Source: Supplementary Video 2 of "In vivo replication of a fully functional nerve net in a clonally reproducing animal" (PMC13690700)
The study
The authors follow how the nervous system forms in buds growing on the freshwater polyp Hydra vulgaris (strain AEP), and test when and how buds show behaviours such as mouth opening and contraction, using transgenic lines, calcium imaging, cell ablation and behavioural tests.

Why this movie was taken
It belongs to the feeding-stimulus tests. The parental head was removed with a single transverse cut, in the described assay 5–10 min before testing. The parent with its attached bud was then given 10 µM reduced glutathione (GSH), a chemical feeding stimulus, and the bud tip was watched. A printed label reads "Parent headcut, TP5 M.O."; M.O. abbreviates mouth opening, the behaviour scored. "+GSH" is printed in the last frame. The supplement calls the bud TP3, but the label says TP5 (a later stage), so the stage is uncertain. Single view, apparently without fluorescent markers; genotype is not stated for this movie. Magnification differs between first and last frames. No clock or scale bar is visible in those frames; frame interval is not given.

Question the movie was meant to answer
Does the bud of a headless parent respond to GSH with mouth opening, and if so, how?

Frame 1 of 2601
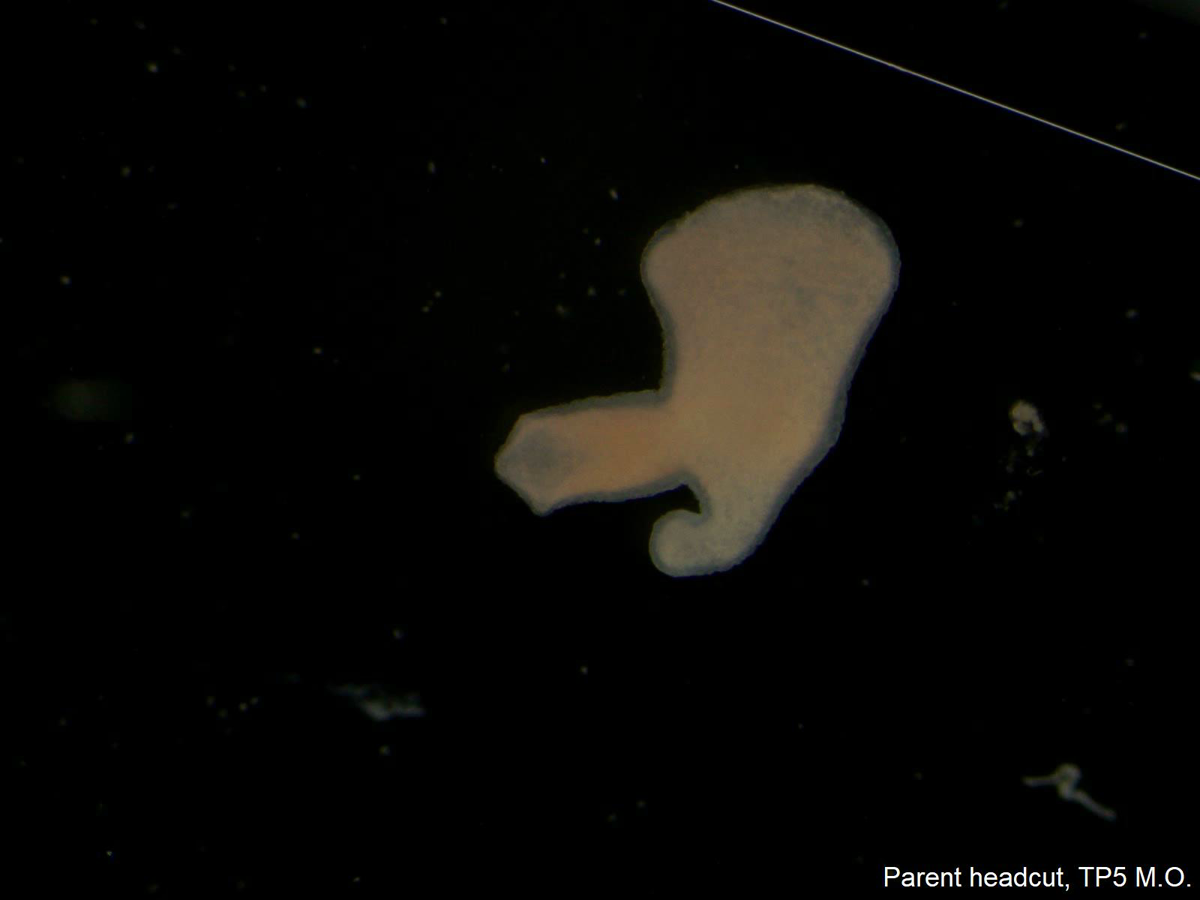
This is a headless Hydra parent still carrying a bud, two polyps continuous in tissue and, in Hydra generally, in gut cavity too. Both are double-walled tubes: the paler rim is mostly ectoderm, and the denser, warm-toned core is endoderm around the gut. The parent's broad upper end has no tentacles or hypostome and is already rounded off, as expected once muscle contraction and epithelial stretching draw a cut closed. Its lower end narrows into a curled peduncle and foot.

The bud projects from the lower body column. Its free end is angular, with corners flanking a blunt dome that are probably early tentacle rudiments around a forming hypostome; this alone cannot settle the stage.

In adult Hydra, glutathione leaking from wounded prey triggers feeding: the nerve net recruits the epitheliomuscular cells of the hypostome, whose radially arranged ectodermal processes pull the mouth open. With the parental head gone, its head neurons cannot drive the bud, so any opening would point to circuitry in the bud or the remaining parental body.

At present no opening is visible at the bud tip; the outline there is continuous, and the darker patch behind it could be thinner wall or underlying cavity. The label does not yet announce GSH, so I take this as the likely baseline.

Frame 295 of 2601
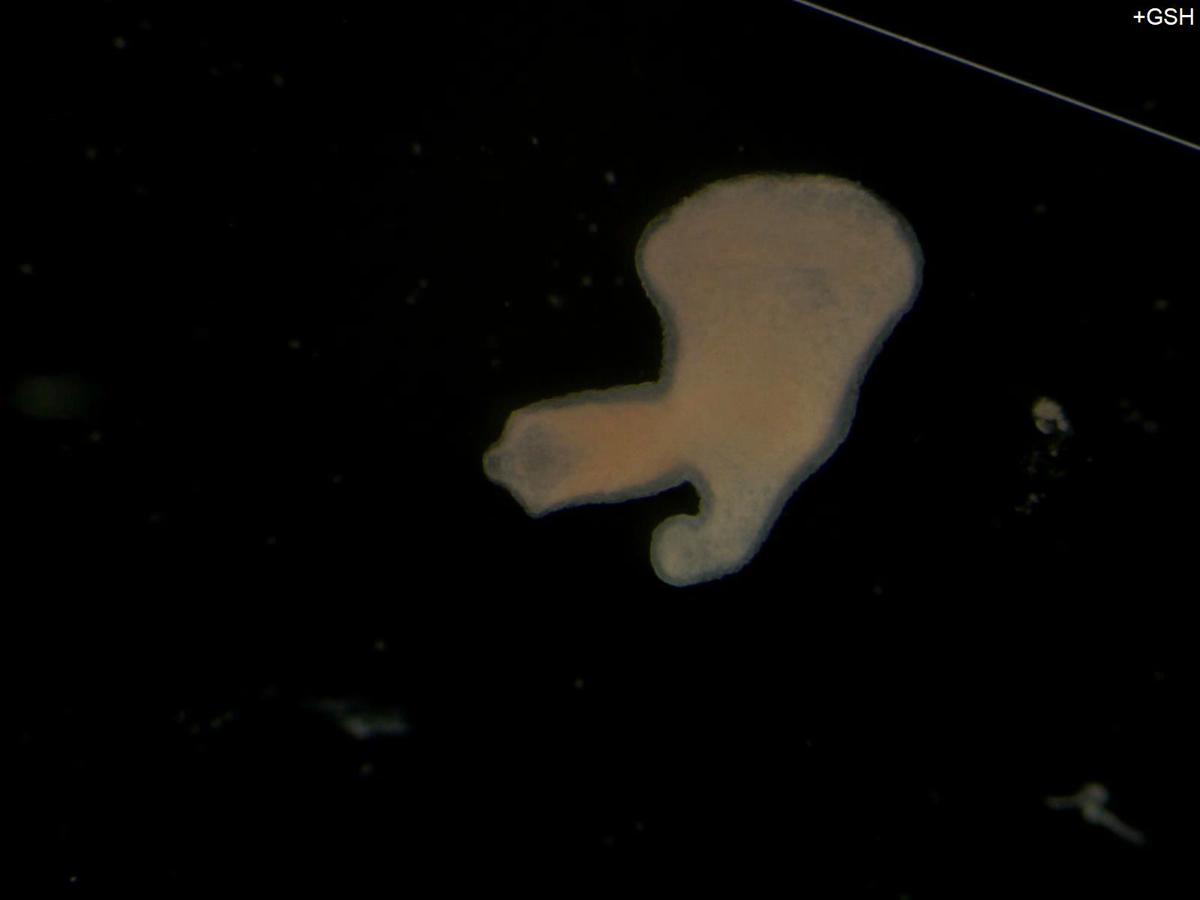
The bud's oral tip is changing under glutathione in a way that most likely represents a mouth-opening response. Its broad dome draws into a small rounded knob with a slight waist, while the flanking corners, probably tentacle rudiments, stay in place. From about frames 100 to 145 the tissue just behind the tip's thin rim also turns dark and translucent. It dims from about 0.84 to 0.72 of the bud column's brightness before any zoom begins.

In Hydra, endoderm reaches the surface at the mouth (PMC10942621), and contraction of ectodermal muscle fibres stretches that site open (PMC11925399). A cap losing its dense endoderm would fit endoderm drawing aside as the oral epithelium is stretched. In the study's companion recording, named the mouth-opening response of a bud on an intact parent, the tip forms the same translucent knob, larger, and its rim also looks unbroken in profile. An unbroken rim here is therefore no evidence against a response, although the hole itself is not resolved.

The change follows the GSH label, but the baseline is only a few frames, so a spontaneous movement cannot be excluded. Bud neurons may recruit the muscle processes, and gut pressure could help push the knob out. The bud and the parent keep their size until the slight zoom-in, so neither contracts as a whole.

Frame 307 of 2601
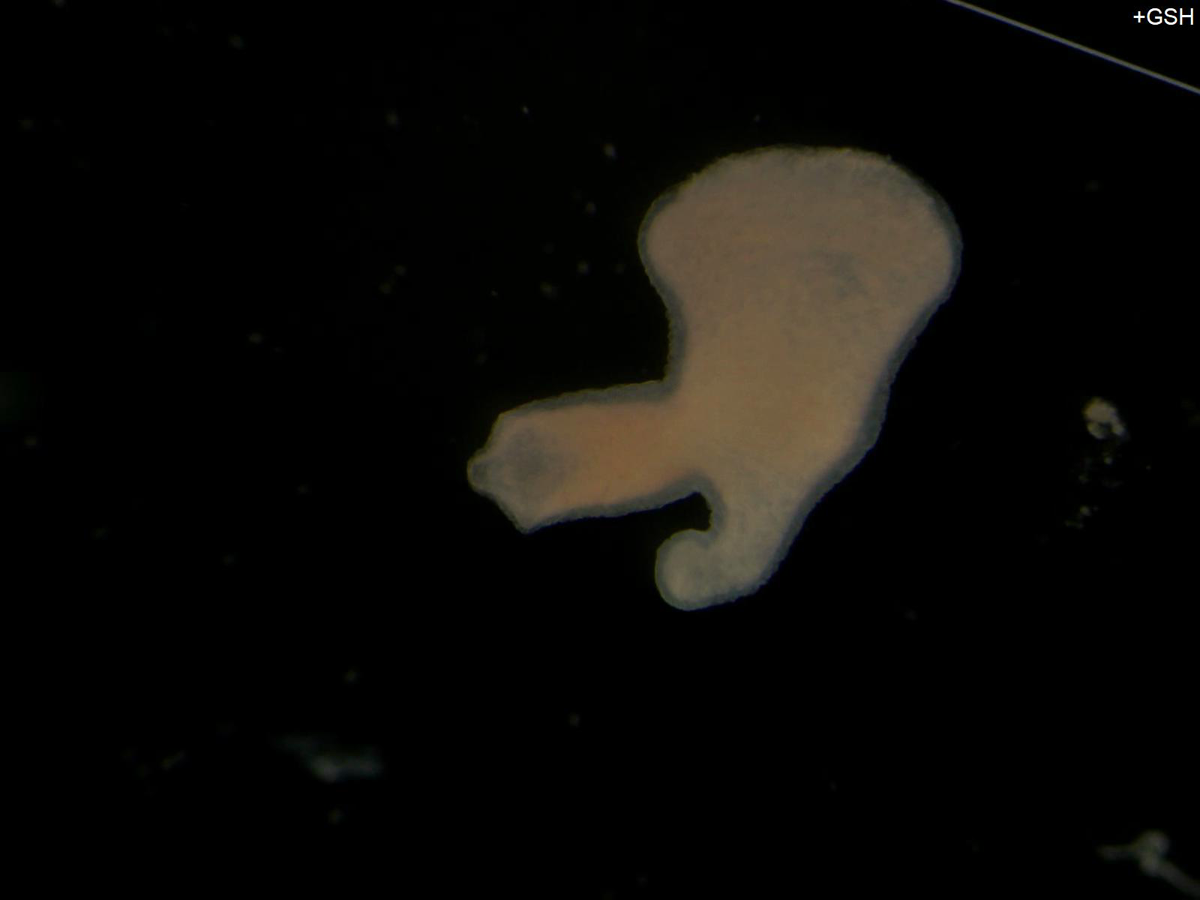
The bud's hypostome holds its probable mouth-opening posture: the small knob, the slight waist and the dark, translucent interior behind the rim all persist between the flanking corners. Everything looks about 12% larger, but the parent, the bud and the debris around them enlarge nearly together, so this is the zoom and neither polyp has grown or swollen.

The knob neither relaxes nor advances over these 12 frames, which suggests a held tension or pressure state in the oral epithelium. The stretch is too short, and its real duration unknown, to separate sustained epitheliomuscular contraction from bulging by gut fluid. The bud column and the parent keep their proportions and the foot stays curled, so no whole-body contraction accompanies it. No gap is resolved in this side view, but the continuing absence of dense endoderm at the tip fits an oral opening seen edge-on.

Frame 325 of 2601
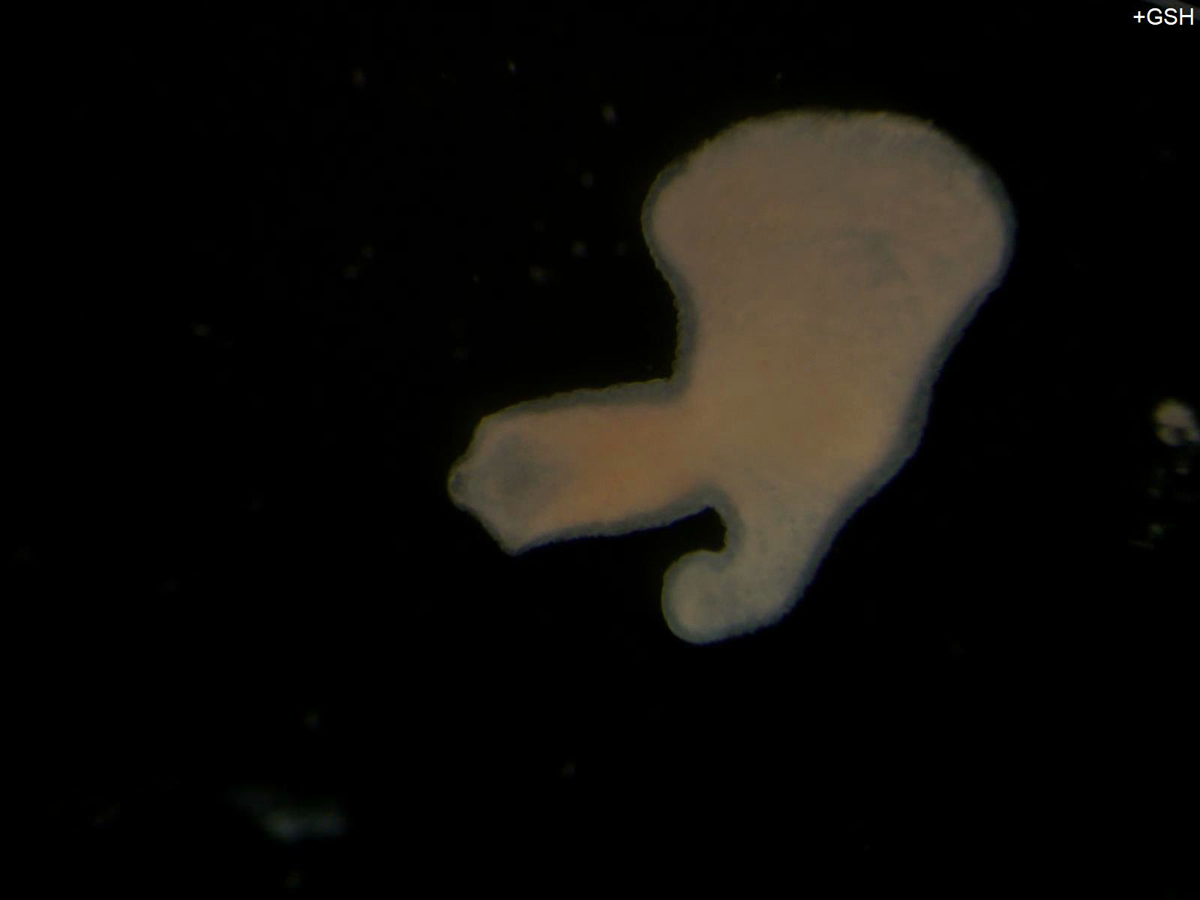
The bud's oral epithelium is still holding its probable mouth-opening posture under glutathione. The small hypostomal knob projects between the two corners, with a thin rim around an interior that remains dark and poor in dense endoderm. The knob may look slightly narrower against fuller shoulders, but the difference is at the limit of what can be resolved here, so I would not call it relaxation or progress.

Parent, bud and the spacing of the surrounding debris all enlarge by roughly 15%, so this is further zoom and not swelling. The bud keeps its proportions, and the parent's rounded stump and curled foot are unchanged. The body-wall muscle processes therefore show no net shortening in either polyp.

A knob that persists this long argues against a brief twitch, but active epitheliomuscular tension and gut pressure on a compliant tip still both fit. The profile does not reveal whether a true hole has parted the mouth epithelium.

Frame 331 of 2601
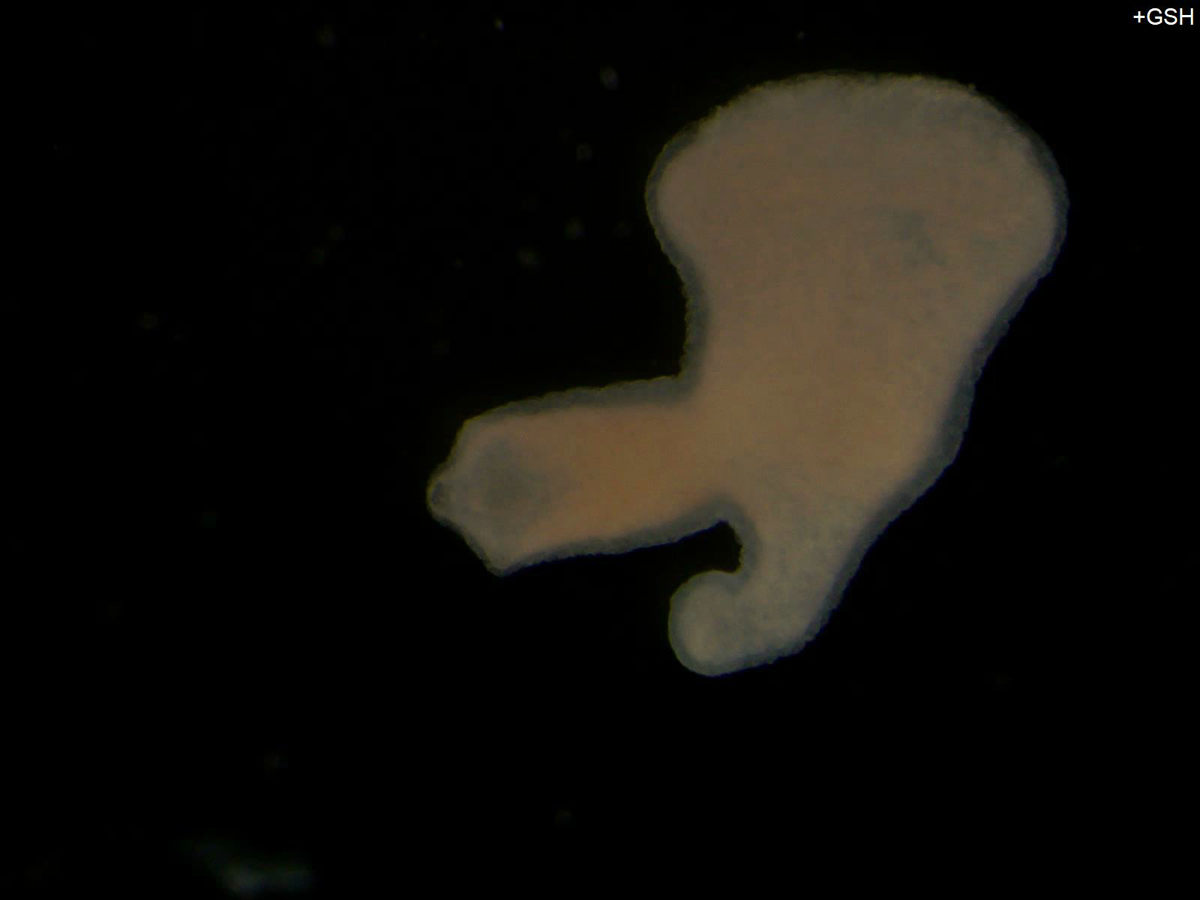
The bud's oral epithelium keeps its probable mouth-opening posture under glutathione. The hypostomal knob still sits between the two corners, and its thin outer rim stands out around a dark, translucent centre. This darkening was present before the latest zoom, so higher magnification sharpens it but does not create it. Missing or thinned endoderm at the mouth site is the likeliest reading, and a shallow dimple seen from the side remains possible.

The parent's length and width and the bud's length all enlarge by about 13%, and the debris spreads apart with them, so this is zoom again. The parent's stump is not inflating, and no body-wall contraction is squeezing gut fluid toward the bud. A sudden pressure pulse from the parent is therefore unlikely over these six frames, although steady gut pressure could still help hold the knob out.

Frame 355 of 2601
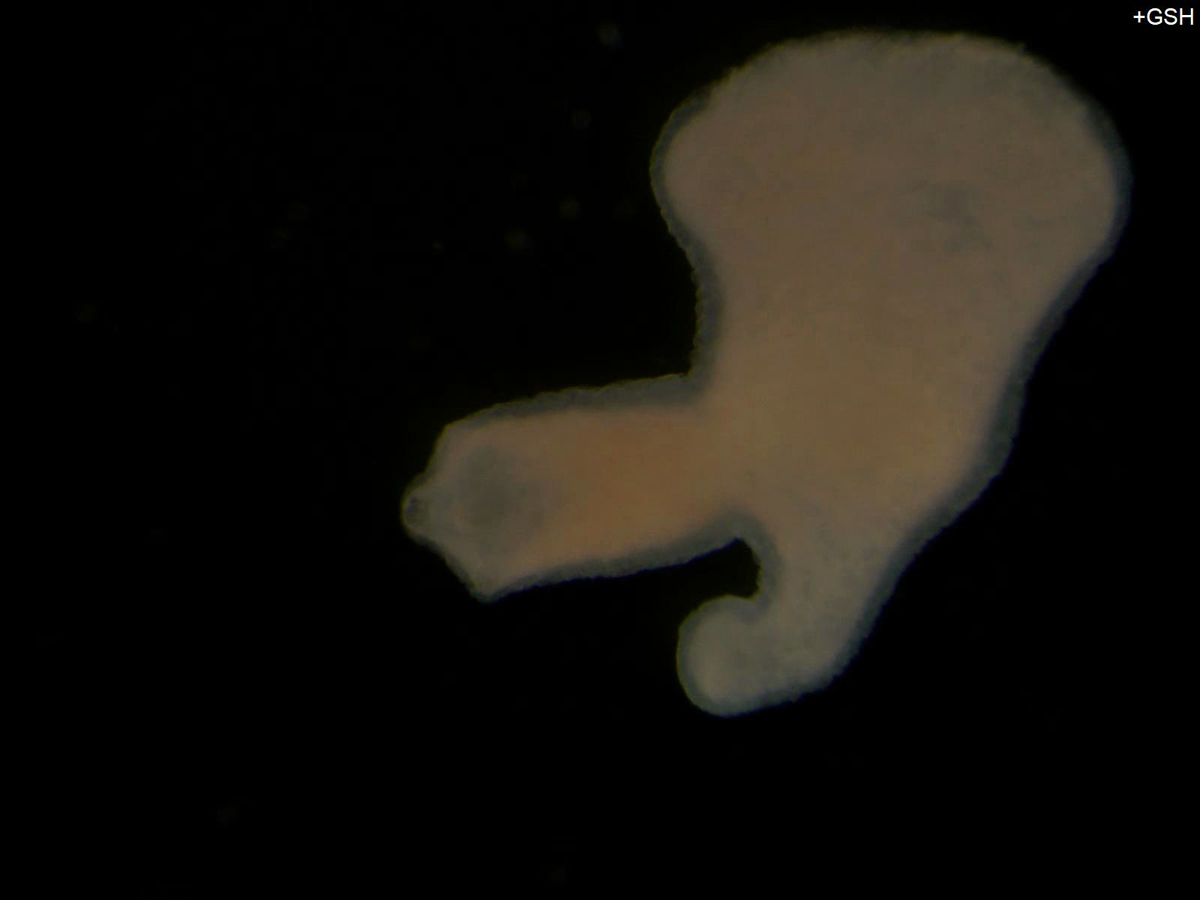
The bud's oral epithelium still holds its probable mouth-opening posture under glutathione. The hypostomal knob keeps its size relative to the bud head, with a thin rim around a dark interior between the two corners. From frame 331 to 347 the magnification is steady and neither polyp shortens, swells or bends visibly. This is cleaner evidence than before that the knob is a held state. The later enlargement of about 13% is shared by parent, bud and foot, so it is zoom.

The larger, fainter dark patch farther back in the bud head also keeps its place and relative extent. It was present before the knob formed and is therefore probably a standing feature, such as paler head endoderm or underlying cavity, separate from the dark cap at the tip. The cap's interior shows slightly more texture, perhaps the edge of the drawn-back endoderm, but the magnification could account for that.

Steady muscle tone and steady gut pressure both remain possible as the force that holds the posture.

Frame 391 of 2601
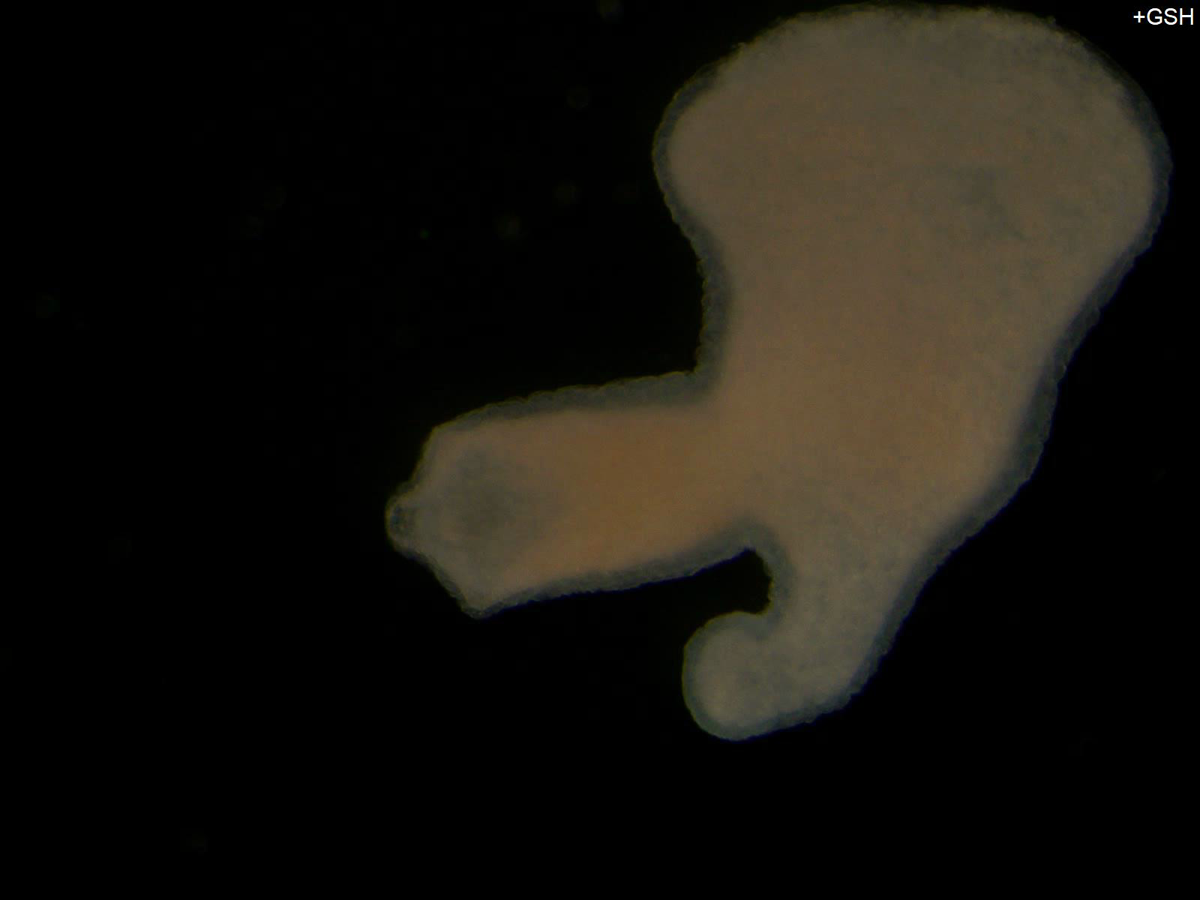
The bud's probable mouth-opening response is near its fullest: the hypostomal knob stands out a little more from the head, its neck is more clearly indented, and the area behind its rim is close to its darkest so far, about 0.65 of the bud column's brightness. Sharper focus, which also resolves the scalloped ectodermal surface along both polyps, could account for part of the crisper outline.

The cap looks translucent, with a thin rim around a darker interior, and lacks the warm tone of the endoderm in the bud column. Dense endoderm has therefore probably drawn away from the mouth site, leaving stretched, thin oral tissue or a small opening seen edge-on; a shallow dimple seen from the side could look similar. The rim is unbroken in profile, as it also is in the companion bud whose response the authors name mouth opening. Muscle tension around the mouth, gut pressure, or both could hold the knob out.

The bud, parent and foot enlarge together by about 7–8%, consistent with zoom, and keep their proportions. Neither body column contracts, so the response remains local to the bud's mouth region.

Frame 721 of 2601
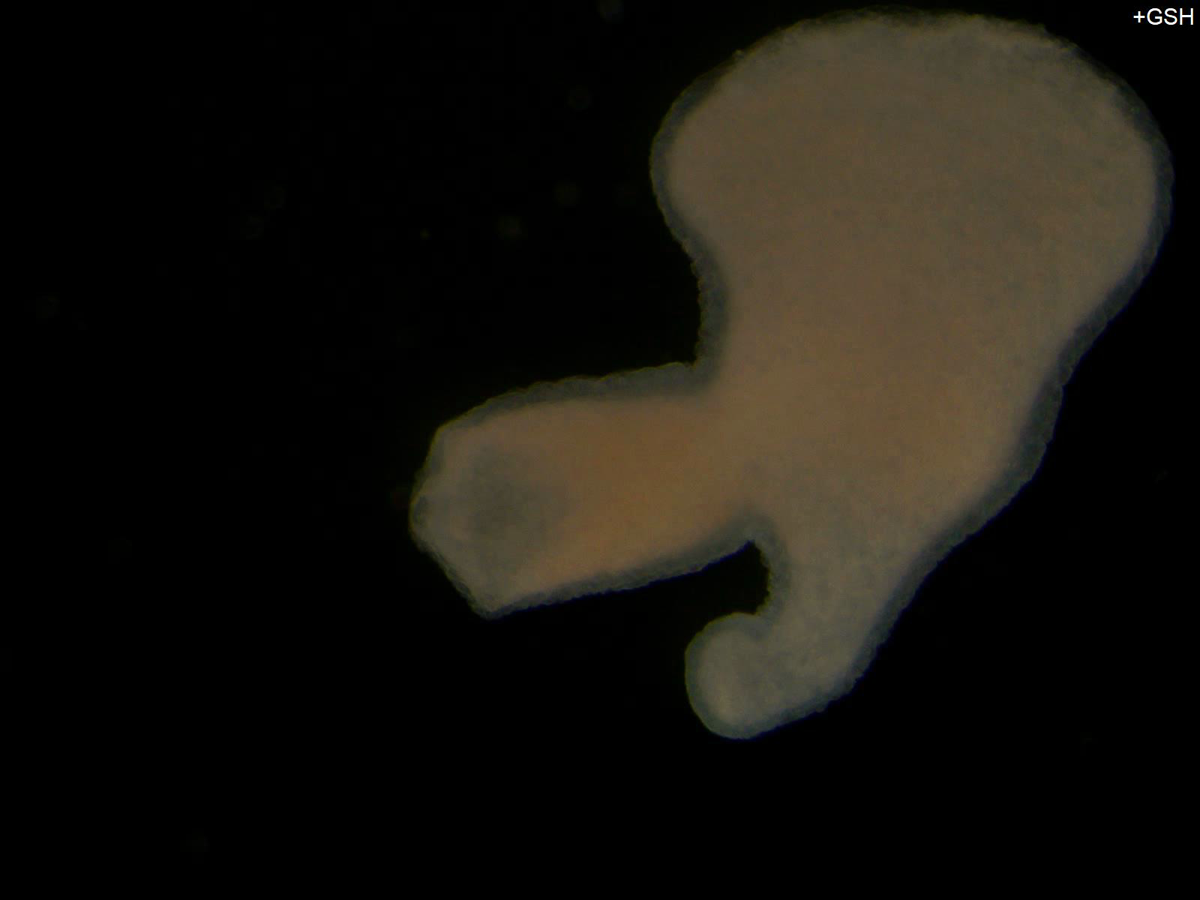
The bud's probable mouth-opening response holds and then subsides while glutathione is still present. The translucent cap stays at its darkest, about 0.63 of the bud column's brightness, through about frame 541. Between about 541 and 556 it narrows abruptly to a dark lens as the tip draws back. It deepens briefly near 626 to 646, then fades to about 0.84 by the end, and the knob is absorbed into a low, broad dome. Magnification is steady, so this is a real change and the posture is reversible, not fixed bud anatomy.

The returning dense tissue suggests that endoderm is closing back over the mouth site as tension in the surrounding ectodermal processes relaxes. Falling gut pressure could also lower the knob, but neither polyp visibly deflates; the bud even becomes about 5% wider. A small dark lens remains under the rim, so closure may be incomplete.

The bud's shortening of about 6% comes mostly from the lost knob; its flanking corners shift only a little, and the parent barely changes. The movement stays local, unlike a whole-body contraction. The step near frame 541 is faster than the slow sinking that follows, which would fit release of active tension.

